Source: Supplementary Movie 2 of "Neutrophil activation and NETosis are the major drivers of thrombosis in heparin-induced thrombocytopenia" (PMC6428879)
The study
HIT is an immune reaction to the anticoagulant heparin, mediated by IgG antibodies against heparin/platelet factor 4 complexes. The authors study how blood cells respond to these immune complexes, using patient samples, human blood in microfluidic channels, and mice.

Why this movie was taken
It is part of a set that recreates the HIT condition under flow; companion movies follow platelets and extracellular DNA. Fresh human whole blood ("WB" in the printed label) was incubated with IgG purified from HIT patients plus heparin (0.5 U/ml) at 37 °C, then perfused through a microchannel coated with von Willebrand factor at arteriole shear stress (67 dyne/cm2). Single panel, fluorescence microscopy. Red is the neutrophil signal, according to the label; the methods indicate anti-CD15 Alexa 647. Perfusion lasted up to 30 min, but the frame interval, playback speed, flow direction and scale are not given. No control is shown in this file.

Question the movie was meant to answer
What do the labelled neutrophils do on the coated surface while the treated blood flows, and how does their signal vary over time and across the field?

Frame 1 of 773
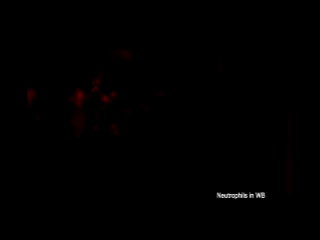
The system is human whole blood flowing over von Willebrand factor, with only the neutrophils visible through CD15, a surface carbohydrate; red cells and platelets are present but unlabelled here. In HIT, IgG binds PF4/heparin complexes and the resulting immune complexes engage FcγRIIa, a receptor carried by both platelets and neutrophils (PMC10179321). At arteriolar shear, immobilised VWF normally captures platelets through GPIbα, whereas neutrophils rarely hold on unaided. From other work, activated platelets give them a foothold: on surface-bound IgG complexes under much gentler flow, human neutrophils adhered only when platelets were present, through platelet P-selectin and neutrophil PSGL-1 (PMC12867151); how far integrin Mac-1 firms that bond differs between studies. The experiment asks whether HIT-treated neutrophils settle on this surface, whether they cluster, and what becomes of them.

At the start, neutrophil signal is sparse and weak. A loose group of bodies, some touching, occupies one part of the field, while most of the surface carries no detectable neutrophils. The whole frame is very dim, so attached cells could lie below detection. This patchiness would fit recruitment to local platelet deposits, but that is a guess because platelets are not shown. The bodies vary in size and brightness, and the smallest could be fragments or out-of-focus cells. One frame cannot separate attached cells from passing ones, nor show whether any have released DNA.

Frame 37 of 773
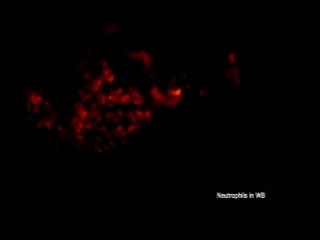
Neutrophils are being held in clusters on the VWF surface despite arteriolar shear. Many CD15-positive bodies keep their places through most of the interval while other signal comes and goes around them, so these are attached rather than passing cells. Exchange with the flow is seen early: a bright, elongated body at the edge of the main cluster splits, smears across the gap and is replaced within a few frames by a compact second group beside the cluster, which then stays. The simplest reading is one neutrophil aggregate let go by the main cluster and caught just beyond it, which also suggests the direction of flow. Another bright body lodges within the main cluster, changes outline and shifts slightly, and late on a further bright body streaks across the cluster.

Activated platelets bound to VWF probably supply the footholds through P-selectin and PSGL-1, but FcγRIIa-driven neutrophil activation could contribute.

At the end, the main cluster appears rearranged into many smaller bodies just as brightness falls across the whole field and landmarks are displaced unequally. This marks a break in the recording, so it cannot be read as sudden detachment or fragmentation. My earlier "sparse" reading now looks too strong: the opening frame was uniformly dim and probably hid cells already attached.

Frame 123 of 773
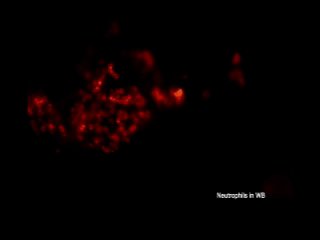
The neutrophil aggregate is holding on the VWF surface and remodelling internally rather than washing away. Its outline and neighbouring groups largely persist, while CD15-positive bodies fill gaps in its lower half, so capture or rearrangement continues without obvious net loss. The persistent granularity supports a packing of many small units, although without a scale I cannot say whether each is a cell, a fragment or a membrane patch.

Some units align into strands. One forms across the cluster midway, lasts through the middle of the interval, then breaks into a beaded line. The row above it outlasts it and is still there at the end, as is a short, thin strand on the cluster's upper margin. Shear probably draws loosely bonded cells into line, and only some of these alignments give way. DNA strands could also organise them, but CD15 does not report DNA.

The bright aggregate at the cluster's edge becomes more compact and intense, perhaps by cell packing or a change in focus. Beyond it, an isolated pair and a nearby small body creep slowly away from the cluster together, as if their anchorage, probably platelet-rich, is yielding under drag.

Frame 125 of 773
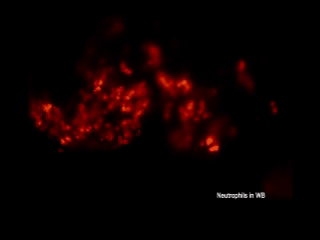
The neutrophil deposit has gained a second, looser cluster across a break in the recording. CD15-positive bodies now fill a previously empty area beside the main aggregate, including a granular clump and two compact, very bright bodies, and they are still there one frame later. The whole field more than doubles in brightness and loses sharpness in the same step, so the cluster need not have appeared suddenly: it could have built up cell by cell, or landed as a preformed neutrophil-platelet aggregate, while nothing was being shown. The main aggregate does not shrink to match, so the newcomers probably came from the flowing blood rather than by breaking off it. The hazier bodies may be out of focus, or lie higher in a deposit growing into the lumen.

The attached material has reorganised over the same gap. The smaller neighbouring group now joins the main aggregate along its lower edge, the edge bodies have shifted and the distant pair has moved further away. These displacements differ in direction, so a simple stage shift does not explain them; drag on unevenly bonded material would. Because the length of the gap is unknown, I cannot give a capture rate.

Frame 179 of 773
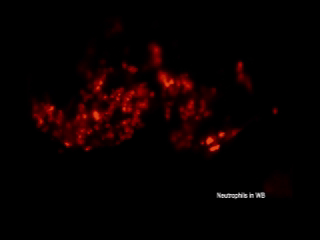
The second cluster is firmly anchored: it keeps its position and general layout throughout, so its neutrophils are withstanding arteriolar shear alongside the main aggregate. Its hazy parts resolve into granules early in the interval as the whole field sharpens, which points to focus and weakens my suggestion that the haze showed growth into the lumen.

Neutrophil material is still being added at the margins. Late on, a third bright CD15-positive body joins the two compact ones, with a tapered extension ending in a faint thread. This is probably a captured cell or small aggregate drawn out by drag; a membrane tether or a DNA strand carrying CD15-bearing debris is also possible, but neither is identified here. Another body settles on the main aggregate's lower edge and stays, whereas a small one near the distant elongated group lingers, then disappears, suggesting weaker attachment. The far pair becomes a single body, by loss or merging. A bright spot inside the main aggregate appears only at the end, so its retention is unknown.

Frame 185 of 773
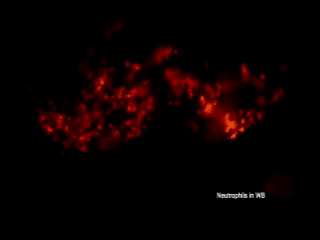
The neutrophil deposit has yielded as well as held: across another break in the recording it is shifted and rearranged, and it then keeps its new layout. The main aggregate has moved slightly toward the second cluster and opened internal gaps, while the second cluster is displaced further and reshaped. Its hazy lower group and threaded bright bodies have given way to a dense granular clump with a chain of small CD15-positive bodies alongside. The distant elongated group has barely moved, and the second cluster now reaches it, so this group forms part of the cluster's upper rim. The field dims sharply at the step, so these changes were probably spread over unseen time, but their unevenness still points to shear overcoming some bonds and not others, with new capture possible. "Firmly anchored" was therefore too strong for the second cluster.

Haze beside the clump may be neutrophil material above focus, and the rounded unlabelled space it helps border could hold platelets; neither is established. Near the end, a body within the second cluster becomes very bright, exceeding the field-wide brightening, so a neutrophil probably lodged there or moved into focus.

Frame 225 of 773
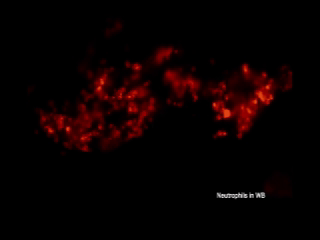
The second cluster is deforming under load while the main aggregate stays almost still, so the neutrophil deposit is unevenly anchored. The cluster's brightest CD15-positive body creeps steadily away from the main aggregate, yet a body on the cluster's upper rim barely moves. Early on, the dense lower clump disappears and a ring-like one appears beside the unlabelled space, then drifts only slowly. It probably swung there as some bonds broke and others held, though replacement by newly captured cells is possible.

The unlabelled space narrows, so it is not a rigid gap. Drag could be folding the cluster inward; contraction of unseen platelets is another possibility.

The hazy tissue below gradually resolves into a granular wedge while the neighbouring bright body stays sharp, supporting neutrophil material entering focus, perhaps by settling toward the surface. A bright body touches the main aggregate's edge and is soon gone, whereas a short row persists below the second cluster: capture remains selective.

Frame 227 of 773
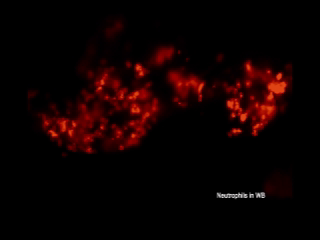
The second neutrophil cluster has given way further, extending its earlier slow creep. Its brightest CD15-positive body, the short row below and the granular wedge have all moved away from the main aggregate by similar amounts, as if still linked, while the upper-rim body has advanced far less and probably marks a stronger anchor. The main aggregate has shifted only slightly and keeps its pattern, so a stage shift alone cannot explain this. The whole field brightens by about 40% in the same step, which marks a break in the recording, so the advance was probably slower than it looks. Drag breaking some bonds and turning the cluster about its remaining attachments would fit.

The ring-like clump is replaced by a compact, intensely bright mass with another bright body above it. Brightening across the field contributes, but this local gain is larger; newly captured neutrophils, tighter packing or sharper focus could each produce it. A bright, elongated body with a beaded tail now lies along the edge of the group between the clusters, perhaps a cell stretched by drag. CD15 alone cannot show whether DNA is involved.

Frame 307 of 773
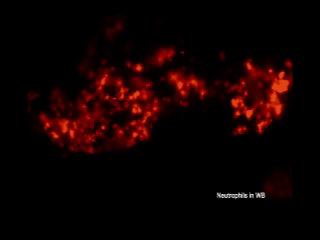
The second neutrophil cluster goes on yielding, now gradually: its lower bright body and the short row creep away from the main aggregate and slightly upward, fastest early on, while the upper-rim body stays put. This strengthens the idea that drag is swinging the cluster about a surviving anchor, and because it is continuous, no recording gap is needed to explain it.

The compact bright mass travels with the cluster and persists, so its neutrophils are retained. Below it, diffuse CD15 signal condenses into a bright column, probably through packing, added cells or sharper focus.

The main aggregate holds its pattern, and its lower edge facing the second cluster becomes more granular. Dim bodies appear above its far end late in the interval and stay, suggesting further capture or material entering focus. Several bright bodies within it flare briefly and vanish, consistent with failed tethering. The elongated body I described as stretched is likewise soon gone, leaving the beaded tail, so it was weakly held or passing.

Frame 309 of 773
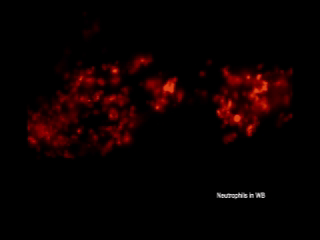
The second neutrophil cluster has swung further from the main aggregate while remaining tied to the surface at its upper rim. Because the main aggregate, the outlying groups and the upper-rim body all shift together with their spacing largely intact, most of this jump is a moved view rather than detachment. Relative to them, the cluster's lower bright body, short row and lower column have advanced away, strengthening the idea that drag is turning it about a surviving anchor. The recording was interrupted at this view change, so the advance is probably gradual creep compressed into one step.

The compact bright mass gives way to an irregular chain, probably as its neutrophils spread along the deforming cluster. Haze beyond it lies in newly exposed field, so it is not evidence of new capture. In the group between the clusters, one CD15-positive body becomes intensely bright and persists while its surroundings dim, suggesting that a neutrophil arrived, neighbours packed together or a cell entered focus.

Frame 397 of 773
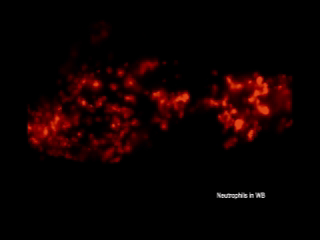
The neutrophil deposit is deforming and lengthening in the space between its two clusters. The intermediate group creeps steadily, mostly sideways to the line joining the clusters and only partly toward the second one, and it travels further than the slow drift shared by the whole field. Its brightest CD15-positive body changes from a compact block to a hook and then an elongated band pointing toward the second cluster, as expected if drag pulls on loosely bonded cells. Bodies on the main aggregate's upper edge shift toward the second cluster too, so flow probably runs that way, with the intermediate group swinging across it on uneven bonds.

About midway, a short row of neutrophil material appears on the facing edge of the second cluster, lengthens toward the intermediate group and stays, closing most of the gap. Captured cells are likelier than mere focus, and platelets or DNA could span the remaining faint stretch, but neither is shown. The second cluster's swing has largely paused, so its remaining anchors are holding for now.

The main aggregate's far end brightens and stays bright, suggesting added or more tightly packed neutrophils. Bright spots at the tip of the outlying group are lost, indicating weak attachment there. A large bright body within the second cluster appears only at the end, so its retention is untested.

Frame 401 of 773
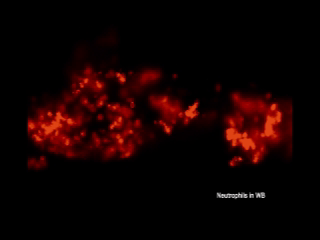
The neutrophil deposit has bent and reorganised across a break in the recording, and then holds its new layout. The main aggregate has barely moved, the intermediate group more and the second cluster most, mainly sideways to the line joining them. The upper-rim body, which I took as an anchor, has travelled with its cluster, so its hold yielded or the view turned. Brightness and focus change in the same step, so a slower swing under drag has probably been compressed.

The second cluster's neutrophils are largely retained, now concentrated in two bright masses around a dimmer centre. The large body whose retention was untested probably forms part of one. Packing or new capture could explain this, but the upper part blurs as these masses sharpen, so a focus change contributes.

The row narrowing the gap fades to a smear, so the bridge I described was less secure than it seemed, or has left focus. The main aggregate's far end consolidates into a brighter band, suggesting packing or capture there; the group newly visible below it may simply have entered the field.

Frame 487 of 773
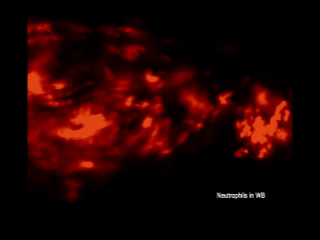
The neutrophil deposit first swings back and then starts to slide downstream. It holds its layout at first, gaining only sharpness. Just past the middle of the interval, within a few frames, the intermediate group and second cluster swing sideways, opposite to their earlier bend, while the upstream end of the main aggregate shows no such sideways shift. The deposit is therefore still tethered upstream and flexible downstream, although a break in the recording may contribute. Faint CD15-positive material also appears beside and above the main aggregate, including an elongated body, as the deposit begins to creep.

In the last few frames the main aggregate moves fast along the inferred flow direction, the intermediate group less and the second cluster hardly at all, so the gaps narrow. The moving neutrophils smear into streaks along that direction while the second cluster stays sharp, as expected from bodies moving during each exposure rather than a general loss of focus. The large bright mass can be followed back to the bright band already at the main aggregate's upstream end, so it is mainly existing material spreading and moving; bright material appearing at the upstream edge of view may be a new arrival, pushing from behind. This graded movement suggests upstream bonds failing while the second cluster holds and takes the load. The second cluster stays granular, its two masses now joined through the centre. CD15 cannot identify DNA strands among the streaks.

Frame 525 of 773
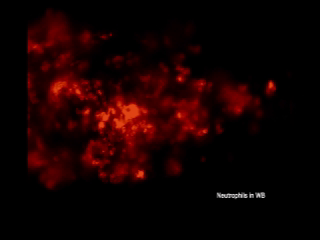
The whole neutrophil deposit has slid downstream, carrying the second cluster almost out of view. Across a break in the recording, the streaked mass is replaced by a broad, granular CD15-positive deposit set forward by about a tenth of the field's width or more. The intermediate group survives the move with its layout recognisable: its compact bright body now leads the deposit, with its hazy part just behind. Most of the second cluster lies beyond the field's edge, where a bright strip is probably its remnant, and the space between it and the leading body has widened, so the cluster advanced somewhat further than the rest. In the companion platelet recording of this field, marks on the surface stay nearly in place through a similar advance, so sliding under drag is likelier than a moved view.

The new layout then creeps only slightly, all parts together, so its neutrophils are anchored for now. Granules border rounded unlabelled spaces, perhaps occupied by platelets. A few small bodies join the upper outlying group.

At the end, a second, smaller break shows the deposit a further short step along the inferred flow direction, its leading body perhaps slightly further than the central mass. One compact part of the central mass becomes granular, bright bodies appear on its upstream edge and the strip leaves view. Loosening and local capture are possible, but parts also change focus.

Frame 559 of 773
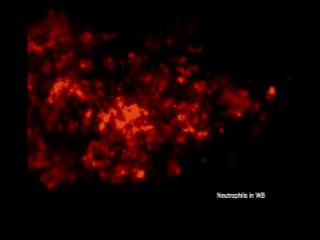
The neutrophil deposit is holding against arteriolar shear, with only its downstream tip still giving a little. The central mass, the ring around the unlabelled space and the bright body at the lower margin keep their places. The leading body and its small neighbours creep sideways by a short distance, probably because fewer or looser bonds hold them under drag.

About a third of the way through, the hazy group downstream of the central mass resolves into separate CD15-positive bodies, while fine granules around the central mass blend into larger patches. These opposite changes without displacement point to a shift of focus through a thick deposit, so the loosening I suggested for the central mass is now less likely.

Small bodies also appear along the upper flank around then and stay. They could be newly captured neutrophils, perhaps on unseen platelets, but the same focus shift could have revealed cells already attached. No large piece visibly detaches.

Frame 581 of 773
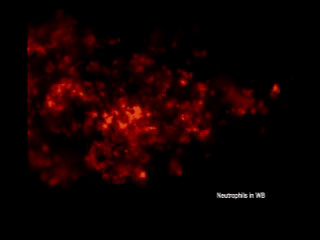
The neutrophil deposit is held firmly upstream while its downstream tip swings on flexible tethers. Early in the interval the leading body and the hazy group behind it flick sideways and spring back within a few frames, whereas the arch, central mass and ring do not follow. The return shows that the tip is tied elastically rather than breaking away, and a passing aggregate or a brief change in flow could have disturbed it. The tip then resumes its slow sideways creep while the rest stays almost still.

Late on, across a break in the recording, the deposit is a short way further along the inferred flow direction and the tip is back nearer the midline, leaving a slightly narrower, more drawn-out layout. The arch advances about as much as the central mass, so it is no better anchored. Small groups on the upper flank shift inward while those below the tip shift the opposite way, so a simple stage shift cannot explain it all. Drag may be streamlining the deposit, or unseen platelets may be contracting and pulling neutrophils together.

The arch gains granules on its upstream limb, through packing, capture or focus. A body on the upper flank brightens late but is no longer recognisable after the step, and a spot in the lower ring lasts only briefly, fitting weak tethering. The central mass breaks into smaller bright units, but the whole field dims, so this is not evidence of net neutrophil loss.

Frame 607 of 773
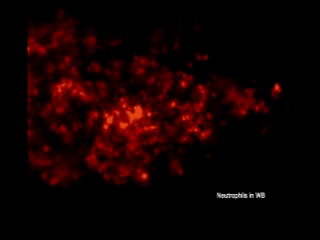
The neutrophil deposit loses a weakly held piece from its upstream arch while the rest resists arteriolar shear. Early on, the bright CD15-positive body at the lower end of the arch's upstream limb spreads slightly, then is gone within a few frames, leaving dimmer bodies. The adjoining crest and central mass stay sharp and in place, so local detachment is likelier than a general focus change, although the piece could have tipped out of focus and is not seen to lodge downstream. The granules this limb had gained were therefore held only briefly.

Late in the interval, neutrophil signal rises below the arch's unlabelled space, and more faintly between the lower ring and the central mass, narrowing the ring's opening. The whole field brightens and softens at the same time, so a focus or exposure change explains part of this; below the arch the rise exceeds the general one, leaving local capture or cells passing through as possibilities. Meanwhile the tip and lower bright body advance slightly along the inferred flow direction, so the deposit still yields a little under drag.

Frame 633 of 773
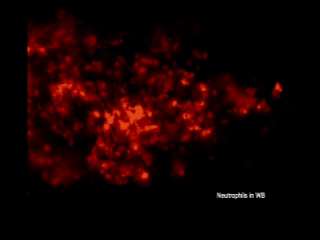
The neutrophil deposit is now mostly holding against arteriolar shear, with local remodelling where the central mass meets the lower ring. The CD15-positive material there gains a bright body early on and narrows into a short column that persists, so at least some of the recent infill is retained. Tighter packing or a newly lodged neutrophil could explain this. The ring resolves into separate granules as the body beyond it and the group at the lower upstream margin blur, so a focus change through the thick deposit probably contributes.

One bright body appears within the ring past mid-interval and is gone a few frames later, fitting a neutrophil or small aggregate that failed to form lasting bonds, though a passing cell would look the same. The bright patches of the central mass enlarge slightly without moving, which the mild general brightening could explain. The tip advances only slightly, and no large piece visibly detaches, so the remaining bonds are largely bearing the drag.

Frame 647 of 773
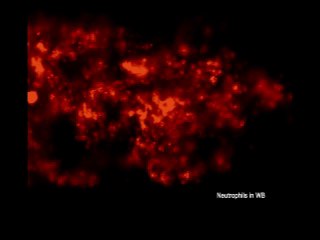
The neutrophil deposit has taken another large advance along the inferred flow direction, then holds its new layout. The advance is seen across a break in the recording: most landmarks move by about a tenth of the field's width, and the former leading body has passed out of view. In the companion platelet recording, marks on the surface stay put while the late deposit advances by comparable steps, so sliding over the surface is likelier than a moved view. The movement is not purely rigid: the lower ring travels further than the arch, widening the space between them, while the central mass and upper flank draw closer. Drag acting on unevenly bonded material could do this.

On the upper flank, a dim group is replaced by a compact, intense CD15-positive mass that persists, and the arch's upstream limb regains a bright clump. Both gains exceed the general brightening and fit new neutrophil capture or packing, although focus also changes. The bright bodies at the upstream edge may simply have come into view as the deposit moved.

The short column is no longer recognisable, so I cannot confirm that this infill was retained. A bright body on the ring soon vanishes, fitting brief tethering or passage. The final dimming is field-wide with nothing displaced, so it does not show cell loss.

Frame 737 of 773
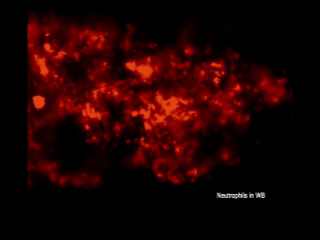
The neutrophil deposit is holding together against arteriolar shear as it creeps slowly along the inferred flow direction. The arch, central mass, upper-flank mass and tip advance by similar small amounts, while the tip also drifts sideways, so the bonds within the deposit are mostly intact. In the companion platelet recording, a late deposit creeps by similar amounts past surface marks that stay still, so this is probably sliding, as surface attachments are broken and remade, rather than a moving view.

The compact upper-flank mass persists but develops two lobes, so the material gained there is retained and is loosening or repacking. The arch's clump also stays. At the upstream edge, the very bright CD15-positive body comes fully into view, confirming that it entered the field rather than arriving from the blood just then. It also shifts steadily sideways relative to its neighbours and becomes more angular, probably turning or deforming on weaker attachments.

Granules between this body and the arch fade, while some beside the central mass sharpen late; focus could explain both, so neither shows loss or capture. No large piece visibly detaches.

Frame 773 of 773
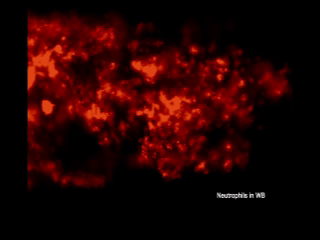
The neutrophil deposit ends the movie still accumulating material at its upstream edge. After an early break in the recording, a large, intense CD15-positive body is present at that edge; the layout then nearly holds while the gap beside this body fills progressively. A branched mass grows across it, joining previously separate bright bodies. The field blurs and then refocuses part-way through, but very bright signal at this edge goes on growing, to about twice its early extent, while the central mass stays constant and neighbouring bodies keep their places. Neutrophil capture and packing on the upstream face are therefore likelier than focus alone, although the large body itself may simply have come into view. Platelet adhesion or DNA could provide the links; neither is labelled here.

Across the break, upstream bodies have advanced further than the central mass and tip, and the lower margin has moved inward, so the deposit shortens. Upstream loading against firmer downstream bonds could do this, as could platelet contraction. A ring-shaped body near the lower ring is soon gone, fitting brief tethering.

Overall, neutrophils persist as a dense, remodelling deposit under arteriolar shear, but without a control this cannot be attributed to HIT IgG here.

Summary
In HIT, IgG-PF4/heparin complexes can activate platelets and neutrophils through FcγRIIa (PMC10179321). In other work, neutrophils under flow needed platelets to adhere to IgG complexes, through P-selectin and PSGL-1 (PMC12867151). Only CD15 is shown here, so these links are inferred.

Neutrophils appear as a few dim bodies at frame 1, though low brightness probably hid others, and as a persistent cluster by frame 37. A second cluster is present at frame 125, then creeps and swings on uneven attachments (frames 185-309). By frame 397 a short row narrows the gap to an intermediate group, but that bridge fades by 401. The intermediate group and second cluster swing sideways, then the main aggregate slides downstream in a streaked blur (frames 447-487). By frame 489 the whole deposit has advanced and most of the second cluster has left view. The deposit then mostly holds, with its tip swinging and recoiling (559-563) and an arch piece lost (607), before another large advance (633-635). Upstream gaps fill by frame 773. The movie is a series of clips: the steps at 37, 125, 181, 227, 309, 399, 489, 525, 581, 635 and 739 coincide with sudden field-wide changes in brightness, focus or layout, so their apparent suddenness is not biological.

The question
Partly answered. CD15-positive neutrophil material stays on the surface under arteriolar shear, gathers into patches and remodels, with bodies added, shifted and sometimes lost. Retention is clearest within frames 37-123, 525-579 and 647-737. The signal is uneven: bright masses sit among dim granules and unlabelled spaces. The CD15-positive share of the field rises from about 7-10% at frame 121 to about 45% at 771, whether the threshold is fixed or scaled to brightness. Growth is therefore likely, but its amount is uncertain because exposure, focus and view change. Single cells cannot be counted, and without scale or timing there are no rates. Without a control, the movie cannot show that HIT IgG causes this. CD15 cannot show DNA release, but the companion DNA recording matches this field, and its extracellular DNA follows much of the neutrophil layout, trailing toward the second cluster. That supports the inferred flow direction and a neutrophil-DNA deposit.

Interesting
1. Neutrophil material borders rounded unlabelled spaces (frames 185, 581, 773). These could be platelet cores coated by neutrophils, or open flow channels. In the companion recordings the large late space holds little DNA but moderate platelet signal, whereas the smaller ring holds little platelet signal, so the spaces may differ. Alignment is approximate and out-of-focus light could mislead. Confocal stacks with CD41 and a flowing dye would test it.

2. The deposit yields unevenly and slides. The second cluster creeps about its upper rim (frames 185-309), the tip swings and recoils (559-563), and the deposit advances in large steps. In the platelet recording surface marks stay nearly still as the late deposit advances, so sliding under drag is likelier than a moved view. I am fairly confident of the movement, less of its cause; platelet contraction could contribute. Tracking against surface marks, with blebbistatin or P-selectin blockade, would test both.

3. Late gains gather at the upstream edge, where a branched mass joins bright bodies (frames 741-773) while the central mass stays constant. Captured neutrophils may recruit more, through platelets, DNA or neutrophil-neutrophil contact. Confidence is moderate for the gain and low for the cause. In another companion movie, DNA of a closely matching deposit fades and retracts after DNase I is added, so following CD15 during DNase, or with PSGL-1 blockade, would show whether DNA holds the neutrophils in place.

